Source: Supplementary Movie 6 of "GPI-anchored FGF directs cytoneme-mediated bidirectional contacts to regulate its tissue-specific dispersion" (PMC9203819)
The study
The authors examine how a Drosophila FGF, Branchless (Bnl), passes from a group of Bnl-producing cells in the larval wing imaginal disc (the bnl source) to the air-sac primordium (ASP), a tracheal epithelium overlying the disc that carries the Bnl receptor, Breathless (Btl). Both tissues extend cytonemes, thin signalling filopodia. The authors express different forms of Bnl in the source and study cytonemes of both tissues.

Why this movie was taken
It belongs to the comparison of Bnl forms, and shows the condition in which source cells overexpress Bnl:GFP. Time-lapse of a live, ex vivo cultured wing disc. Only the ASP is shown, in red (btl>mCherryCAAX, a membrane marker); the Bnl:GFP channel is not shown and the source is not marked in red. Single panel. The printed clock runs from 0 to 150 min over 16 frames, so about 10 min apart if evenly spaced. Scale bar 10 µm.

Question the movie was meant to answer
How do ASP cytonemes behave over time, in number, length, direction and movement, when the source overexpresses Bnl:GFP?

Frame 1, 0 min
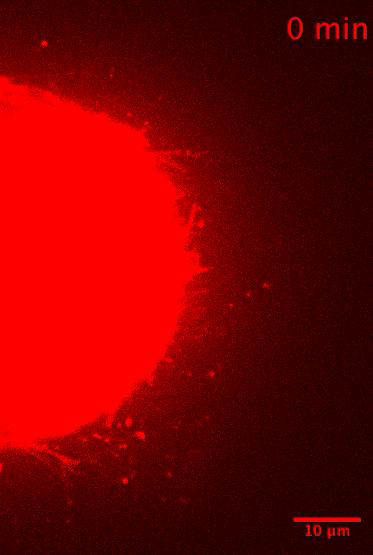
The epithelial cells of the air-sac primordium (ASP) overlie the wing disc, whose source cells make the FGF Branchless (Bnl). ASP cells carry its receptor, Breathless, and extend actin-based cytonemes. In earlier work, Breathless-bearing cytonemes, most of them from the tip and mid-region, touched source cells and brought back Bnl, and the resulting signalling promoted more cytonemes (PMC6224196). Others, mainly from the flanks, carry the Dpp receptor and reach Dpp-producing disc cells (PMC5030081); the membrane marker here shows both kinds alike. The source overproduces Bnl:GFP, testing whether extra ligand changes how many cytonemes ASP cells make, how far and where they reach, and how quickly they turn over. Neither ligand nor source is visible, so contact and uptake cannot be judged directly.

At the start, the ASP is a broad, rounded bulb whose cells are already projecting membrane: mCherryCAAX marks short, fine processes along much of its distal margin, all under about 10 µm. The longest clear one, about 8 µm, stands at one shoulder, and a fan at the opposite flank. They point roughly outward around the curve rather than converging on one spot. The bulb is saturated, which hides cell outlines and cytoneme bases. Membrane puncta lie beyond the edge, densest near the fan; they could be cytoneme tips, segments of cytonemes crossing the focal plane, or shed membrane. One frame cannot distinguish these or reveal movement.

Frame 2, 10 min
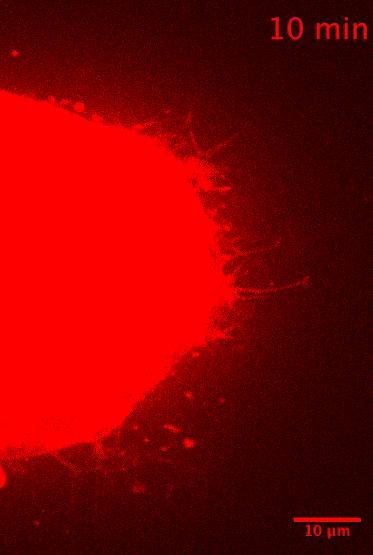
The ASP cells now carry longer cytonemes at the distal tip. One fine process reaches about 11 µm and ends in a small knob, a neighbour reaches roughly 8 µm, and two at the shoulder splay apart. If the longest grew from the short spike seen at the tip earlier, its net extension was under 1 µm/min, plausible for actin polymerisation. However, the earlier row of puncta ahead of the tip, once shifted with the tissue, roughly matches its path, so part of this cytoneme may already have existed outside the focal plane.

The tip itself lies about 5-6 µm farther out and looks more pointed. That is probably tissue movement or a focus change, since epithelial growth is unlikely to be this fast. On the lower flank the fan is fainter, through retraction or loss of focus. Processes still point in several directions, so neither a lasting tip bias nor a response to excess Bnl can be inferred yet.

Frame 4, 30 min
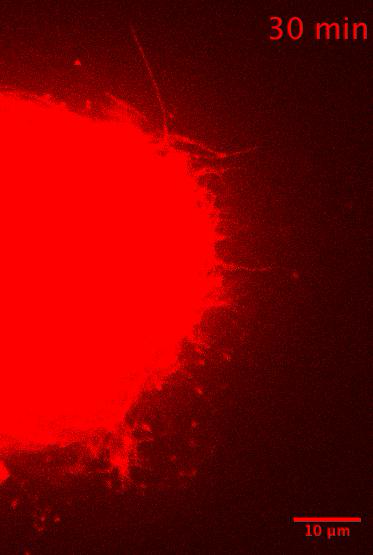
The ASP cells are turning over their cytonemes within 10-20 min, some lengthening while others shorten. At the upper shoulder, one cytoneme now spans about 17 µm; the faint process nearest its base was about 8 µm ten minutes earlier. If these are the same, net extension was near 1 µm/min, plausible for actin polymerisation, though it also swung from leaning distally to leaning back along the flank. Beside it, a straight process of about 11 µm at 20 min has given way to a bent one of about 14 µm, perhaps through adhesion or an unseen obstacle, or because two processes overlap.

At the distal tip, the knobbed cytoneme gave way to a short, thick protrusion and then a thin process of about 7 µm. A punctum persists near the former knob, so the shaft probably retracted or left focus, leaving a membrane remnant or a still-connected tip. On the lower flank, a thin, faint cytoneme ran outward for at least 11 µm at 20 min, leaving the field, and is not visible now. A thick tuft stands there, a few micrometres nearer the tip than the earlier fan, so it may be a new protrusion. The bulb tip has rounded back, supporting tissue movement or focus change over growth. Cytonemes still radiate in several directions, without evident convergence.

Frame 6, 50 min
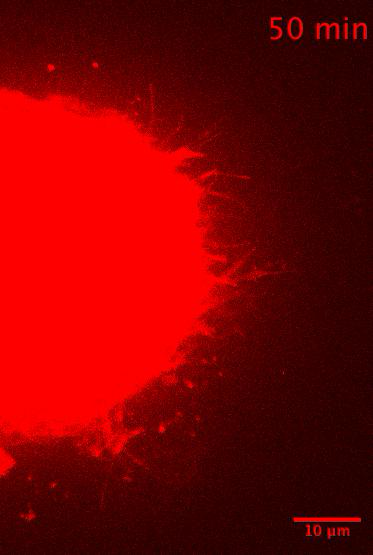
The ASP cells keep remodelling their cytonemes around the whole margin, with no lasting gain in reach. At the upper shoulder, the 17 µm cytoneme was replaced by a thick, forked process of about 16 µm at 40 min. Nearer the tip, a thin, straight cytoneme leaned distally at the same time, visible for about 14 µm, so neighbouring shoulder cells were sending long processes in two different directions. Now only short, mostly faint processes remain there. On the lower flank, the tuft likewise became a branched trunk with arms of at least 13 µm, then a stub. Losing about 10 µm in 10 min requires roughly 1 µm/min, feasible for actin-driven retraction. But both flanks emerged and faded together while the bulb edge drew back by 1-2 µm, so a focus change probably exaggerates the apparent turnover. Continuous arms replacing many of the flank's puncta, which then return, favour some puncta being out-of-plane cytoneme segments over shed membrane.

At the distal tip, the single process became thicker and about 9-10 µm long at 40 min, and has given way to several thin, splayed cytonemes, the longest of similar reach. The cells remain protrusive there, but processes still radiate without convergence.

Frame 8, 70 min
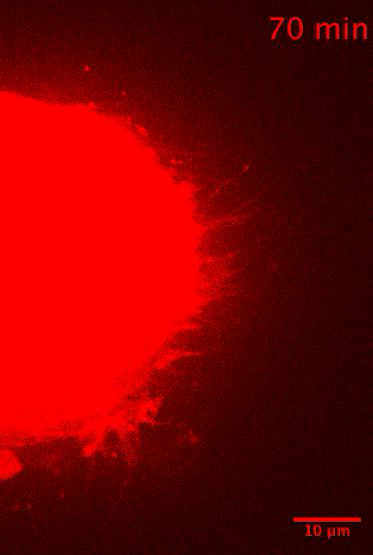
The ASP cells keep replacing cytonemes, with no net gain in reach. At the upper shoulder, a stub grew into a thick-based cytoneme of roughly 10 µm by 60 min, about 0.5 µm/min if it is the same process, and is now gone. A punctum lies near its former end, so the shaft probably retracted or left focus while its tip, or a membrane remnant, stayed behind. At the distal tip, the splayed cytonemes persisted at about 11 µm through 60 min but are now short and faint, while a neighbour nearer the shoulder reaches roughly 10 µm.

On the lower flank, thin straight arms have given way to a thick, ragged protrusion. Nearer the tip, two tapered processes now stand where mostly puncta were seen, again suggesting out-of-plane cytonemes, although real growth would look similar. Both point distally rather than straight out from the flank, hinting at a forward bias. The ASP cells as a whole still show no convergence.

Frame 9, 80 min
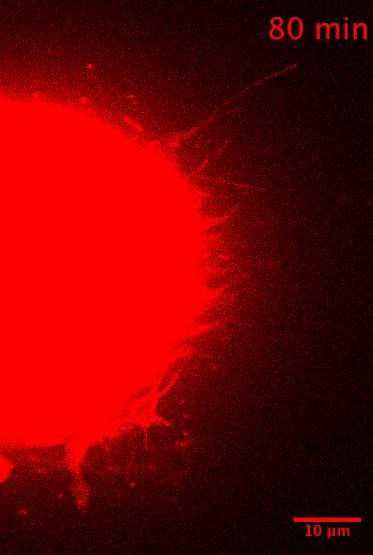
The ASP cells now extend their longest cytoneme so far: from the upper shoulder, a thin, nearly straight process reaches about 21 µm, past the earlier 17 µm maximum. Only puncta and short fragments lay near its base ten minutes ago, so growth from the margin would need about 2 µm/min, twice the earlier estimates. Fast actin polymerisation could manage that, but part of the shaft may have swung into focus. Two neighbours, about 10 and 6 µm long, diverge from it.

The distal tip keeps mostly short, tapered processes, so reach is increasing at the shoulder rather than at the tip. On the lower flank, the ragged protrusion has resolved into a branched web with fine arms pointing in different directions, one along the margin. Farther back, a stub has given way to a roughly 10 µm protrusion, too thick for one typical cytoneme and perhaps a bundle. This spread weakens the hint of forward bias; one long cytoneme does not establish a lasting gain.

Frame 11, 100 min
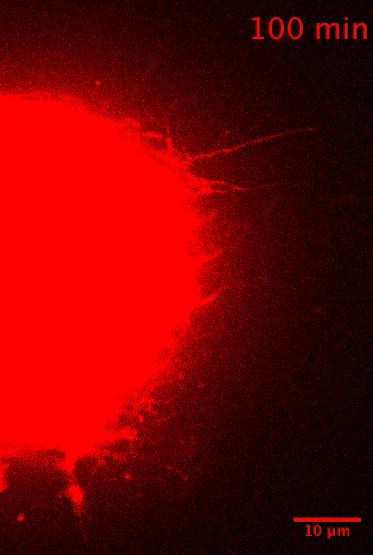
The ASP cells keep long cytonemes at the upper shoulder, but which one is visible changes within about 10 min. The 21 µm cytoneme disappeared by 90 min, leaving shorter processes of about 6-7 µm; now one of about 19 µm extends from a base nearer the tip and leans more distally. If it grew from one of those shorter processes, it extended at just over 1 µm/min; it could also be the earlier cytoneme, swung and back in focus. A straight, roughly 9 µm segment, seen at 90 min with no visible link to the margin, was probably part of a cytoneme crossing the focal plane, so visible lengths can underestimate true reach.

On the lower flank, the branched web shrank to a stub and then to puncta, through retraction, fragmentation or focus loss. The thick protrusion behind it lengthened, then shortened into a beaded form. The distal tip keeps only short processes. The two longest cytonemes now point distally, but reach shows no further gain.

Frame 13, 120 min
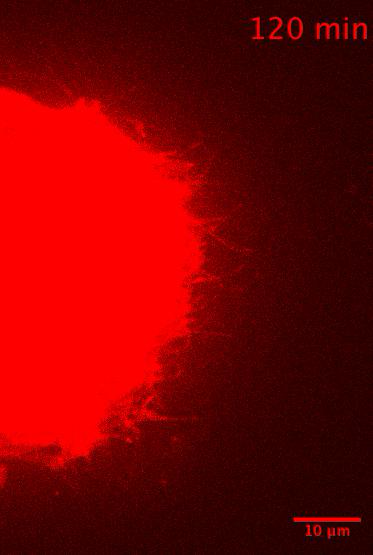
The ASP cells have lost their long shoulder cytonemes and now carry many short ones, spread around the distal tip and lower flank. The 19 µm cytoneme was about 10 µm by 110 min on a similar heading, which fits retraction near 1 µm/min, the pace inferred for extension; by 120 min only spikes of a few micrometres remain there. A fainter, roughly 14 µm segment ran alongside it at 110 min without a visible base, so part of the loss may be lateral swing or focus change. The raised background is a change of image contrast, back to that of the first 70 min; shafts as strong as these would still show, so it does not explain their loss.

At the distal tip, several thin cytonemes splay and cross, the longest about 9 µm, so protrusion there has resumed. On the lower flank, the beaded protrusion shortened into the margin, probably by retraction, while a web with a straight arm of about 7 µm, pointing distally, reappeared nearer the tip. The cells still make cytonemes, but no direction or length gain has lasted.

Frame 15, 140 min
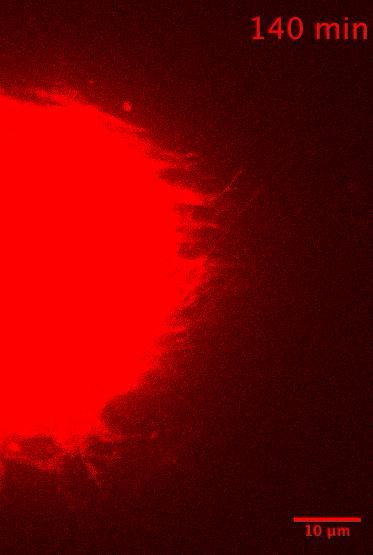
The ASP cells are now most protrusive around the distal tip and adjoining shoulder, still without a lasting direction. One thin tip cytoneme lengthened by about 3-4 µm on much the same heading by 130 min, roughly 0.3 µm/min if it is the same process, slower than earlier estimates. By 140 min it is gone, and a process of about 7 µm leans toward the upper shoulder beside a fainter parallel segment. Such a change of heading suggests replacement or swinging rather than steady guidance.

Tip cells also bear several thick-based, tapered protrusions about 5-6 µm long. The margin between them has receded by a few micrometres, so tissue movement or a focus change probably exposed part of their length.

On the lower flank, the web condensed into a ragged clump, then vanished, leaving a smooth notch; retraction or focus loss could explain this. Farther back, one thin process ending in a punctum points distally and a shorter one outward, so the flank remains protrusive.

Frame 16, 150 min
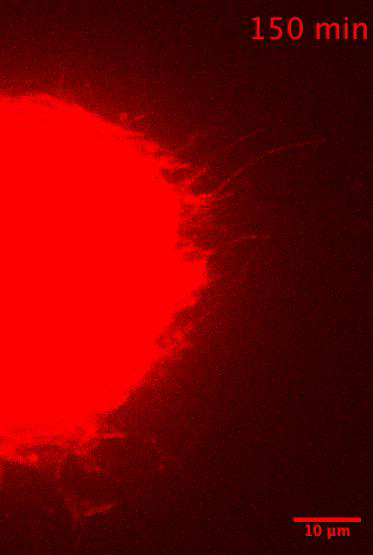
The ASP cells finish in a strongly protrusive state, again reaching long distances from the tip and adjoining shoulder. The roughly 7 µm process that leaned toward the upper shoulder has been succeeded by a curved cytoneme of about 20 µm, matching the earlier maximum. Its proximal part follows much the same path, so it is probably the same process, extending at about 1.3 µm/min, within the range inferred before; a distal part coming into focus could account for some of the gain. Its bend may reflect attachment or steering along an unseen surface. Fainter processes of roughly 9 µm lie beside it and at the distal tip.

On the lower flank, a branched process now reaches about 13 µm away from the bulb, where only short processes stood before, through growth or refocusing. Thus over 150 min the cells keep renewing cytonemes around the margin, without lasting convergence. Whether excess Bnl causes this cannot be judged without the comparison movies.

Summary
Cells of the air-sac primordium (ASP) carry the FGF receptor Breathless and extend actin-based cytonemes. In earlier work, Breathless-bearing cytonemes collected Bnl by touching source cells, and the resulting signalling promoted more cytonemes (PMC6224196); others, mainly lateral, served Dpp (PMC5030081), and the membrane marker here does not separate them. With the source overexpressing Bnl:GFP, ASP cells renewed cytonemes around the visible margin for 150 min. At 0 min all were under about 10 µm. The upper shoulder then made long ones repeatedly: about 17 µm at 30 min, 16 µm (forked) and 14 µm at 40 min, 21 µm at 80 min, 19 µm at 100 min and 20 µm at 150 min. Most were gone or changed within 10-20 min, and by 120 min only short processes remained there. The distal tip mostly bore shorter ones, up to about 11 µm, while the lower flank alternated between fans, branched webs, thick protrusions and stubs, with arms of at least 13 µm at 40 min. Where one process could plausibly be followed, net extension and retraction were about 0.3-1.3 µm/min. With 10 min sampling these are minimum speeds, while focus changes can exaggerate apparent changes.

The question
Partly. ASP cytonemes are numerous and dynamic: roughly 7-14 processes crossed a line 3 µm outside the margin in each frame, most under about 10 µm long, with occasional ones reaching 16-21 µm. They radiate from shoulder, tip and lower flank without convergence. Long shoulder cytonemes lean back at 30 min, both ways at 40 min, and distally at 80, 100 and 150 min. They extend, shorten and perhaps swing within 10-20 min, with no lasting gain in length. Exact numbers and lifetimes are unreliable because of saturation, focus changes and sampling. In the paper's wild-type movie (20 min, 5 min steps, another marker), many ASP cytonemes point toward the source, some exceed 25 µm, and one long one persists for about 15 min. So long reach is not special to excess Bnl. The authors' legend reports faster extension and retraction here; that rests on their measurements across samples and cannot be tested from this movie, which also cannot show contact with the source.

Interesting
First, the longest cytonemes recur at the upper shoulder rather than the distal tip (30, 40, 80, 100, 150 min). In wild-type ASPs, long source-directed cytonemes are commonest at the tip (PMC6224196). Overexpressed Bnl:GFP spread MAPK signalling beyond its normal domain in that work, so shoulder cells may be activated too; alternatively, these are Dpp-receiving cytonemes. Confidence is moderate for the pattern in this one ASP, low for the cause. Imaging Bnl:GFP, a MAPK reporter and tagged Breathless and Dpp receptors in several ASPs, in three dimensions, would test it.

Second, the lower flank makes thick or branched protrusions (40, 80 and 150 min), unlike the mostly thin shoulder cytonemes, although the shoulder also made a thick fork at 40 min. They could be bundled cytonemes or a different, broader protrusion. Confidence is low, since overlap could mimic branching. Mosaic labelling of single cells with an actin marker would separate these.

Third, some long cytonemes bend (30 and 150 min), and puncta lie beyond the margin (0 and 30 min). Bends suggest adhesion or an unseen surface; puncta suggest out-of-plane segments or membrane remnants. Confidence is low to moderate. Fast volumetric imaging with disc and matrix labels would distinguish these.

